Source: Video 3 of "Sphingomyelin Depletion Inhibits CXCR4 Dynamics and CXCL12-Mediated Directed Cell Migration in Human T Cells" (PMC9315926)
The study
The authors treat human T cells with bacterial sphingomyelinase, an enzyme that breaks membrane sphingomyelins down into ceramides, and test what this does to the chemokine receptor CXCR4 and to cell responses to its ligand CXCL12.

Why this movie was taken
It is the untreated control for a chemotaxis assay on primary cells; a companion movie shows enzyme-treated cells. The cells are T cell blasts: human blood mononuclear cells activated for one week with IL-2 and PHA. They sit in a fibronectin-coated chemotaxis slide with 50 nM CXCL12 in one reservoir; the legend places the gradient at the top of the image. Single panel, phase contrast, 10× objective, 37°C; no fluorescent marker. Coloured numbered dots and lines are tracks of selected cells added with Fiji; colours only distinguish cells. The methods give one image every 2 min over 20 h, but the file has 180 frames, so the real time per frame is unsure. The legend's 15 frames/s is probably playback speed. No clock or scale bar is visible.

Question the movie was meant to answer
How do untreated T cell blasts move in a CXCL12 gradient, and does their movement have any preferred direction?

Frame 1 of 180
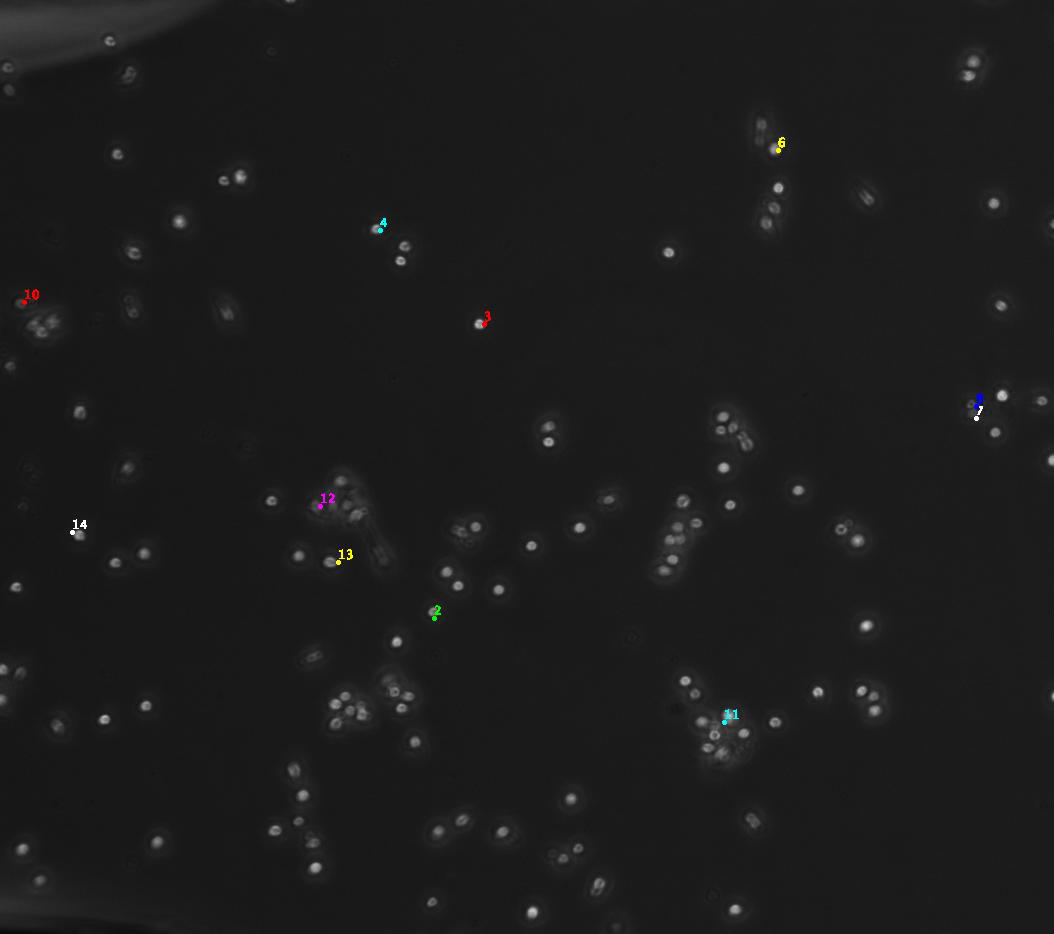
These are human T cell blasts, T lymphocytes pushed into growth by PHA and IL-2, resting on fibronectin in a channel where CXCL12 should be more concentrated toward one side. From other work, T cells sense CXCL12 through CXCR4, which signals through Gαi to PI3K and Rac. Actin polymerises at the front, myosin II contracts the rear into a uropod, and integrins such as VLA-4 and VLA-5 can grip fibronectin. If receptor signalling is stronger on the side facing the source, the cell can polarise and crawl that way; ligand without a readable gradient may only speed up random movement. With sphingomyelins left intact, this control asks which of these untreated blasts do.

At the start, most cells are compact and round, with no obvious leading edge or uropod at this magnification, so few look polarised. A few elongated, blurred profiles could be polarised cells or touching cells out of focus. Many blasts sit alone, while others form pairs, short chains and clusters of up to about a dozen. Activated T cells commonly aggregate through LFA-1 and ICAM-1, which probably explains the clusters, though uneven settling could add to them; some pairs may be recent divisions. The selected cells carry only starting points, so neither motility nor direction can be judged yet.

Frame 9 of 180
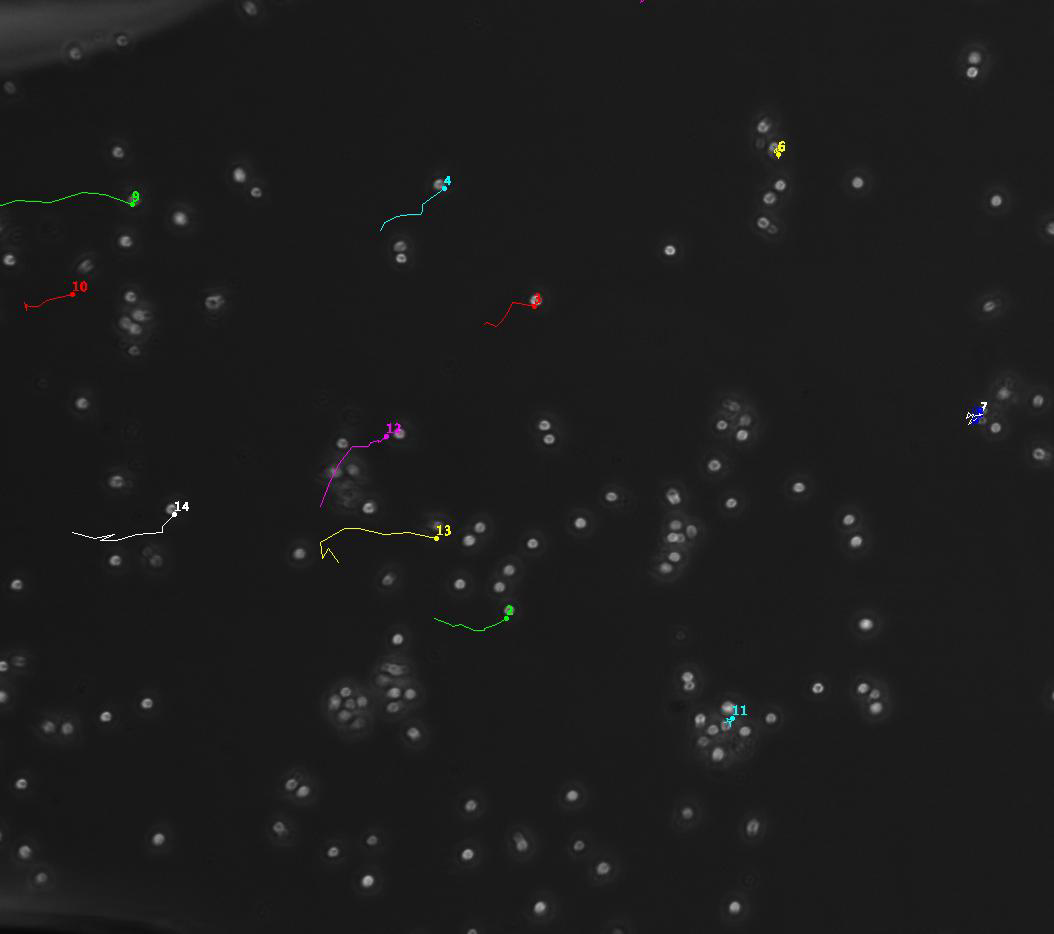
Many blasts have started to move while others hold position, so motility under the same ligand is already uneven. Cell 12 travels along its cluster's edge toward the CXCL12 side, then turns across the gradient and leaves, which suggests that its contacts with neighbours can be broken. Cell 13 changes course sharply before a long run, and cell 14 backtracks before advancing. Such turning fits crawling cells that rebuild their actin-rich front, though the front itself is not resolved.

The mobile tracked cells share a mainly sideways displacement, with a smaller net component toward the source in cells 3, 4, 10, 12, 13 and 14. At least one untracked elongated profile moves away from it. Stationary neighbours rule out simple stage drift, but a loose cluster shifting sideways together leaves open that flow carries weakly attached cells. Cells 6, 7, 8 and 11 only jitter among neighbours, perhaps held by adhesion. Chemotaxis cannot yet be claimed.

Some elongated profiles noted earlier now look round, so they may have been cells blurred by movement rather than stably polarised ones.

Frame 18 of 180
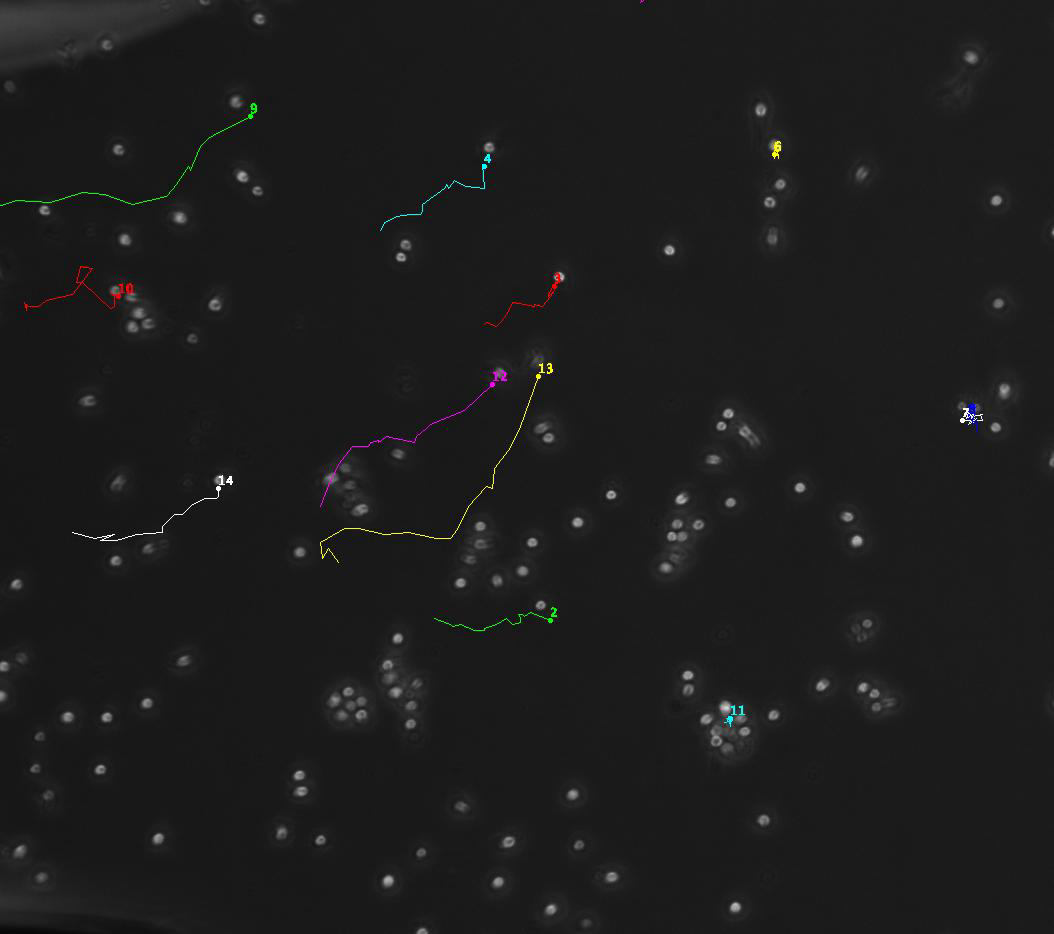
The motile blasts keep crawling, and about half of the tracked ones now steer more toward the CXCL12 side. Cells 9, 12 and 13 make the largest advances: 13 turns from its sideways run and continues sourceward, while 12 hesitates and backs up before a long diagonal run. Cells 3 and 14 now climb more steeply, in small, jagged steps, whereas 4 only keeps its slope. This pause, turn and run pattern fits cells rebuilding an actin-driven front, possibly biased by CXCR4–Gαi signalling, although polarity is not resolved.

The bias is not universal. Cell 10 loops and ends beside a cluster, and cell 2 makes almost no net progress up the gradient. Among untracked blasts that clearly move, nearly all go the same sideways way (about 14 of 15) and the sourceward component is small. Different paths and still neighbours argue against uniform flow as the sole cause, but a drift acting on loosely held cells remains likely. The pattern suggests chemotaxis in a subset at most, and these are selected tracks.

Cells 6, 7, 8 and 11 still jitter in place. Several isolated blasts also stay put, so neighbour contacts cannot explain all immobility; substrate adhesion or weak responsiveness could.

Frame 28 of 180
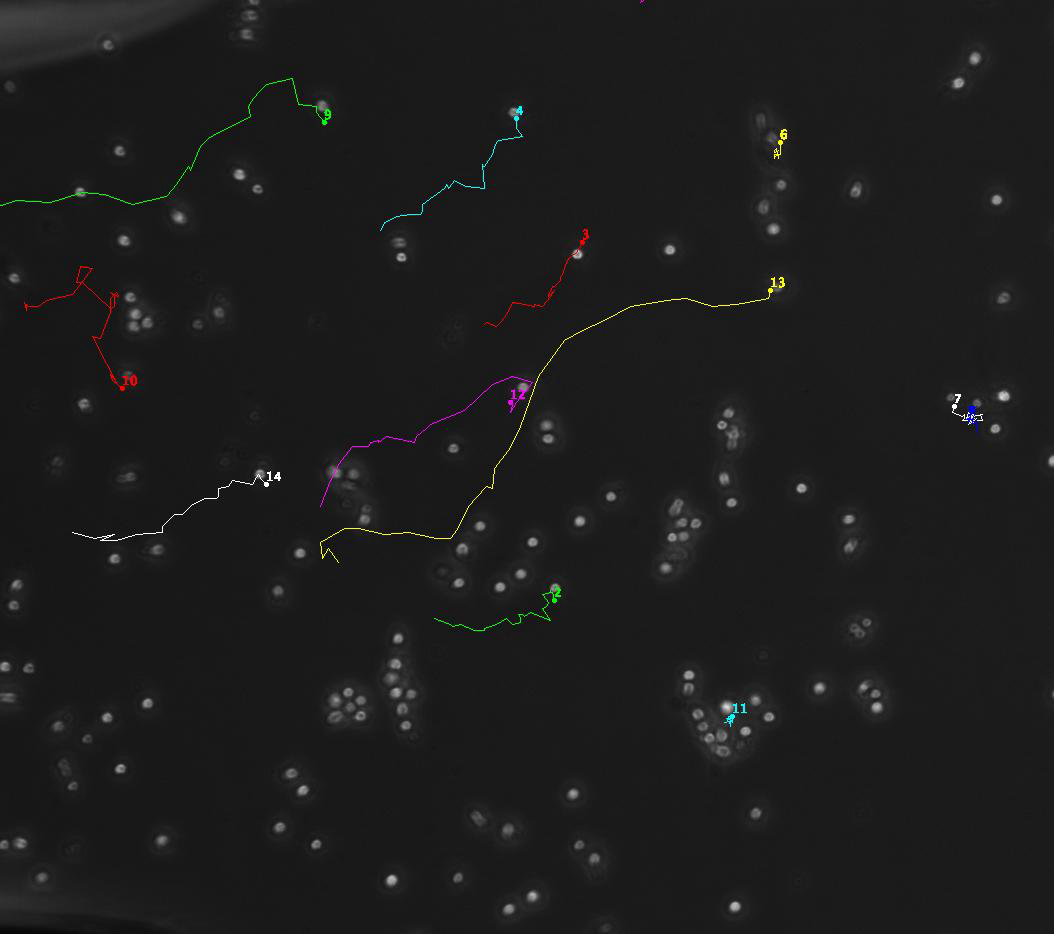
The motile blasts now separate in direction: sustained crawling and steering up the gradient do not always go together. Cell 13 first continues sourceward, then bends into the longest, smoothest run of the group, mostly across the gradient. That fits a stable actin-driven front that keeps its own heading, as a T cell stimulated by chemokine can do without reading a gradient. Cells 3 and 4 cover less ground, yet their short steps keep a clear sourceward component; cell 2 makes only a small turn that way.

Other blasts lose the bias. Cell 9 advances, then doubles back; cell 12 reverses and lingers; cell 10 leaves its cluster's edge and moves away from the source. Noisy front reorientation, CXCR4 desensitisation or a shallow local gradient could each explain this. Cell 12's reversal and cell 7's late sideways step, opposite to the shared drift, further weaken flow as the main driver. The chemotaxis suggested earlier is therefore intermittent.

Cells 6 and 11 remain confined among neighbours.

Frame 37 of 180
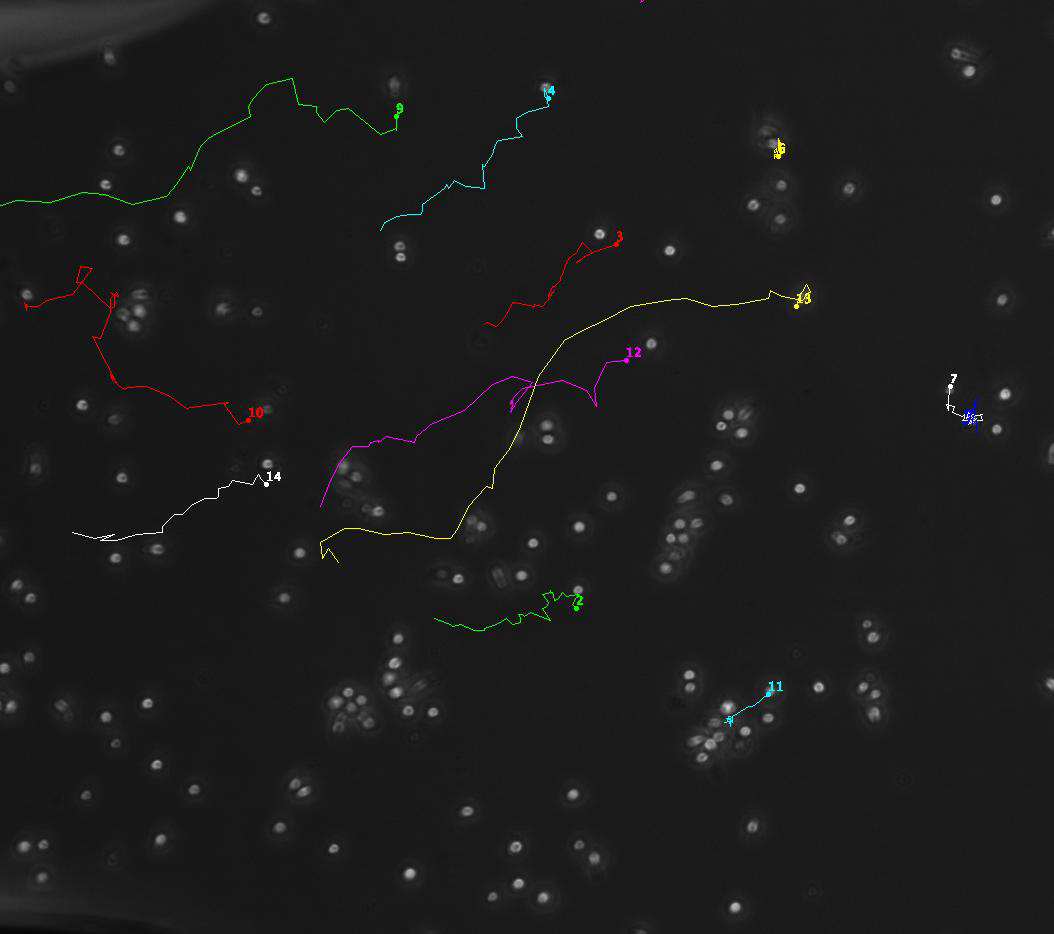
The motile blasts now alternate between running and pausing, and their crawling is mostly across the gradient. Cell 13 ends its long run, stalling and circling locally, so its front was persistent but not permanent. Cell 12, which had been lingering, resumes a sideways run and then turns sourceward, as expected if the actin front can re-form after a pause. Cell 10 also runs sideways while drifting slightly away from the source, and cell 2 only creeps across. Cells 3 and 4 gain a little up the gradient; cells 9 and 12 do so only after detours, and cell 14 nearly stops. CXCL12 may be sustaining motility more than steering it, although a weak sourceward bias remains.

Cell 3's marker zigzags more than its body, so some jagged steps I earlier attributed to front rebuilding are probably tracking error. Track 11 leaves its cluster, but a bright cell remains at its former position; detachment of a neighbour, division or a tracking switch could explain this. Untracked clusters also rearrange, so their contacts are not fixed.

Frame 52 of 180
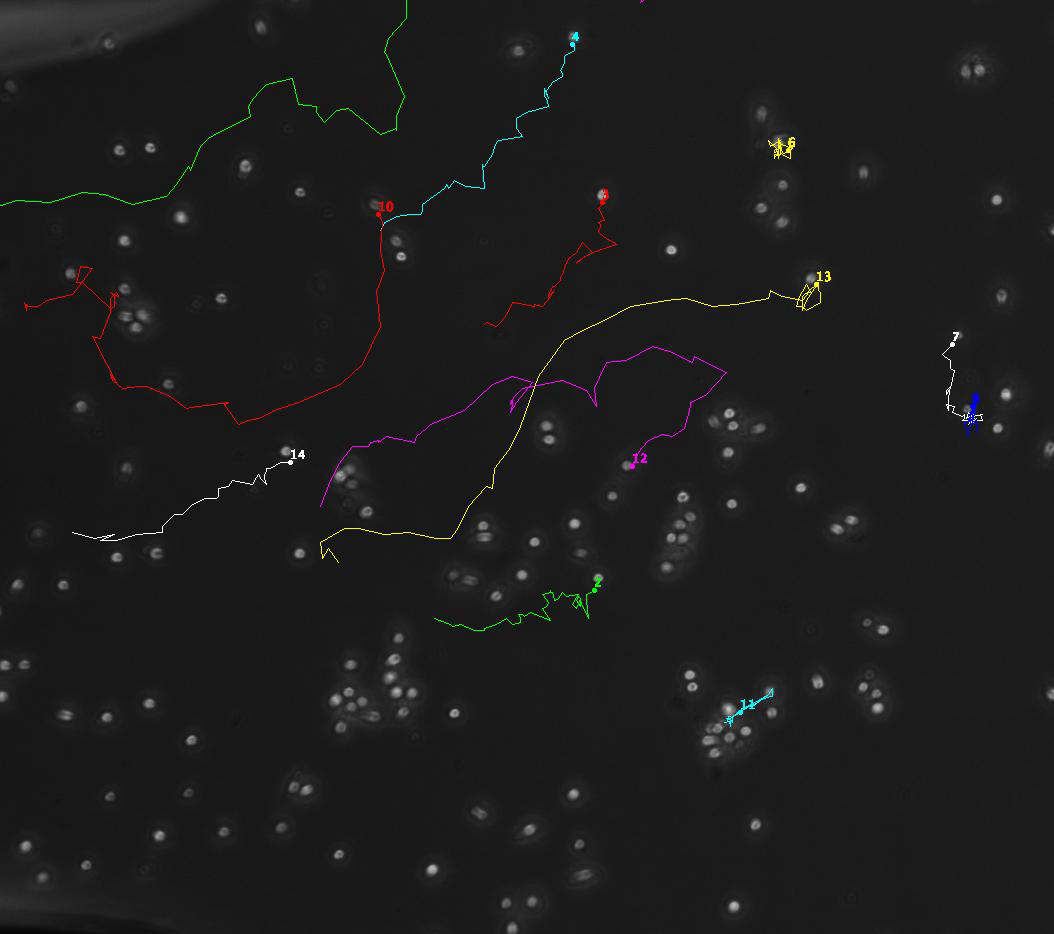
The sourceward bias strengthens in several selected blasts, but not in the population around them. Cell 10 first runs across the gradient, then curves without a visible pause into a long sourceward run, passing a pair of cells without stopping. That fits an existing actin-driven front being steered, probably by stronger CXCR4–Gαi signalling on one flank, though a single turn could be chance. Cell 9 heads sourceward out of the field, and cells 3, 4 and 7 advance more slowly, each by about four cell diameters.

Most untracked blasts that clearly move still go the shared sideways way (about 19 of 24), with slightly more descending than climbing, so a weak drift on loosely held cells or a tilted gradient still seems to shape movement. Cell 12 shows this is not the only influence: it finishes its sideways run, then reverses and crawls away from the source. Cell 13 circles in place, so it remains active without a lasting direction, while 14 and 2 only creep.

Track 11 jumps back toward its cluster while a cell remains near its former endpoint, so a tracking switch now seems likelier than detachment.

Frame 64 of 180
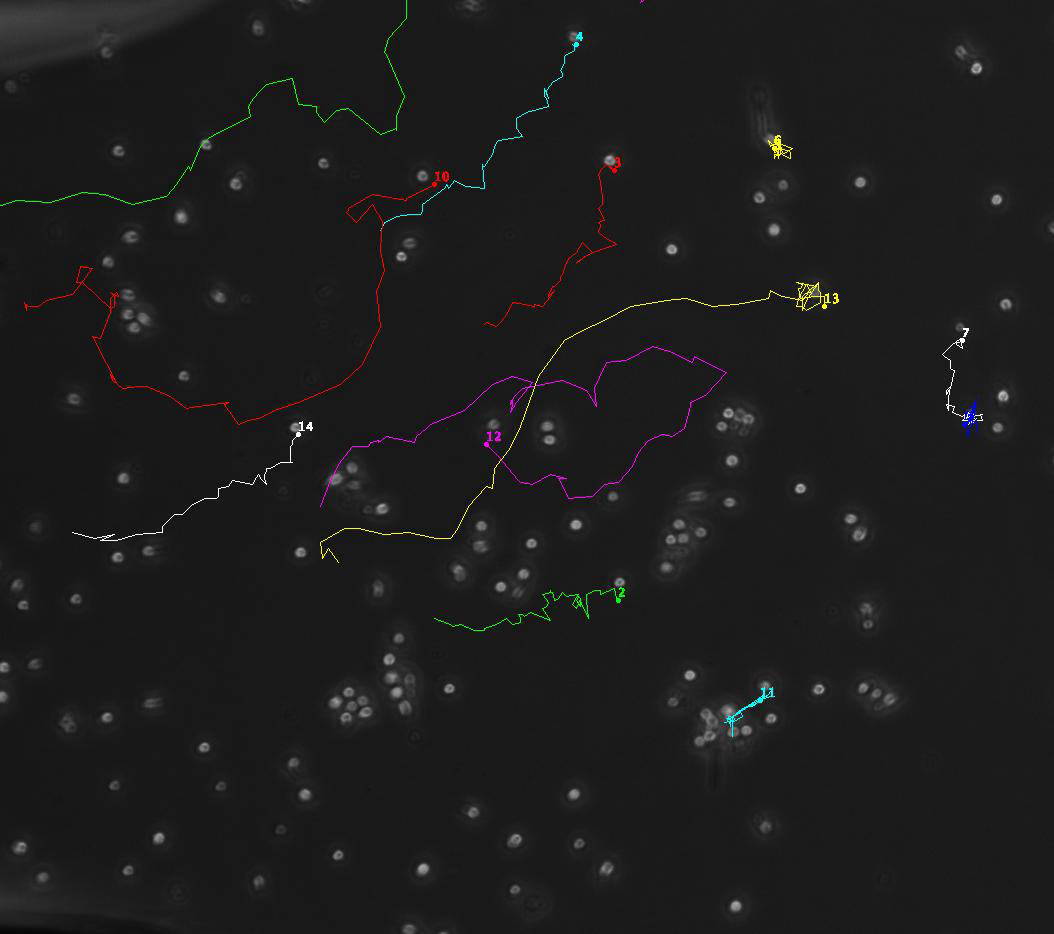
Steering toward CXCL12 again proves temporary, even in the blast that showed it best. Cell 10 ends its sourceward run almost at once: it doubles back through a small loop, then runs mainly across the gradient with only a slight sourceward gain. This weakens my reading of its earlier curve as sustained CXCR4-guided steering; a front that reorients by chance could do the same.

Cell 12 stays motile throughout, first crawling away from the source, then across the gradient, then back sourceward. Its path is now a broad loop with modest net displacement, probably from repeated repositioning of the actin-driven front, and its long run against the shared sideways direction argues against flow carrying it.

Cells 3 and 14 still creep sourceward, whereas 4 stalls, 13 keeps circling locally and 2 edges across. Track 11 jumps between the same two positions again, supporting a tracking switch. Among untracked movers the shared sideways drift now largely fades, and for the first time climbers clearly outnumber descenders, about 14 to 7. The bias is uneven from cell to cell, but it is beginning to show beyond the selected tracks.

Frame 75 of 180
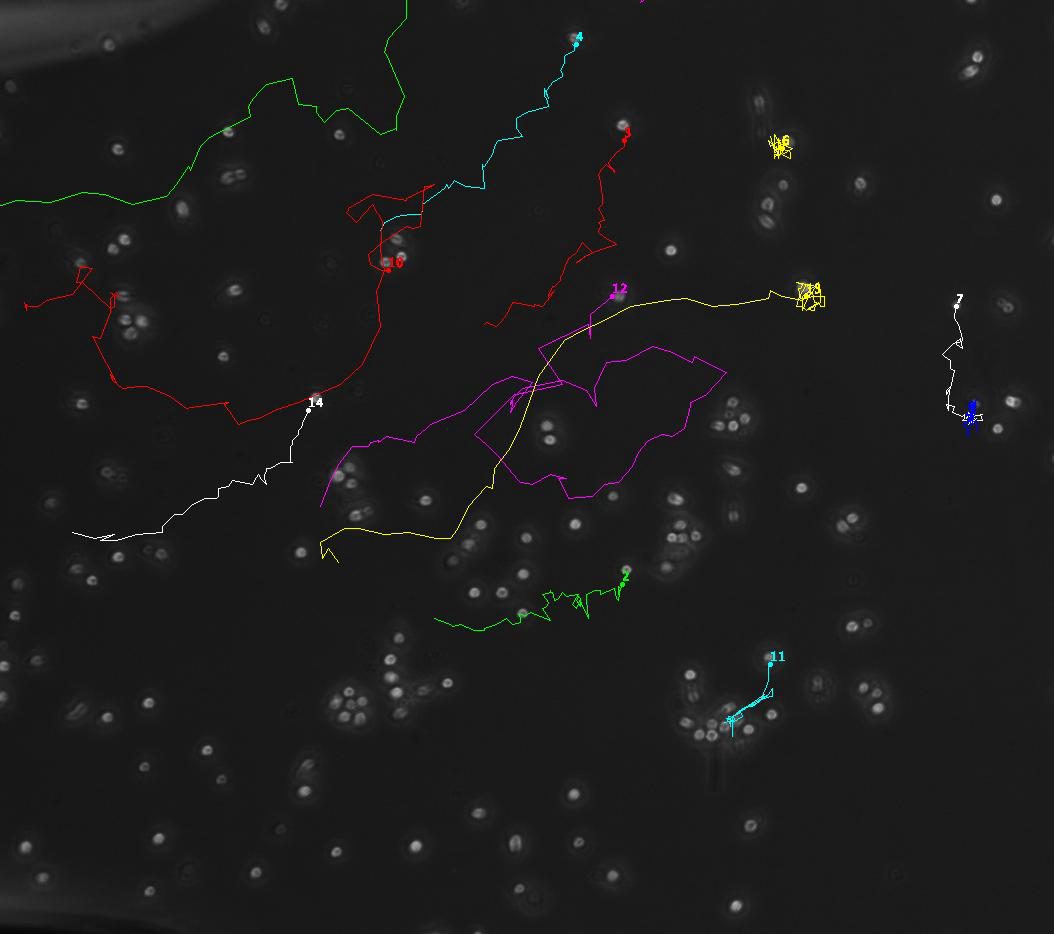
The fast blasts swap directions: cell 12 now makes the strongest advance toward CXCL12, while cell 10 turns back. Cell 12's body crawls almost without a break along a smooth oblique line, gaining ground both sourceward and sideways; its drawn track zigzags more than the cell does. A persistent actin front with a CXCR4-guided bias could produce this, though so could one chance heading that was simply kept.

Cell 10 heads away from the source, skirts the pair it earlier passed, and ends beside it. Its front therefore still works, but it is not climbing the gradient. Adhesion, perhaps through LFA-1 and ICAM-1, may catch it, or the contact may be chance.

Slower cells favour the source more consistently: 3, 14 and 7 creep that way, while 4 stays stalled. Track 11 also follows a real cell moving sourceward from its cluster's edge, so not all of its displacement is a tracking switch. Cell 13 goes nowhere, yet its body shifts by most of a cell diameter from frame to frame around one spot, while some isolated neighbours sit still. It looks tethered: either its front keeps pushing against one firm attachment, or it is passively rocking on it.

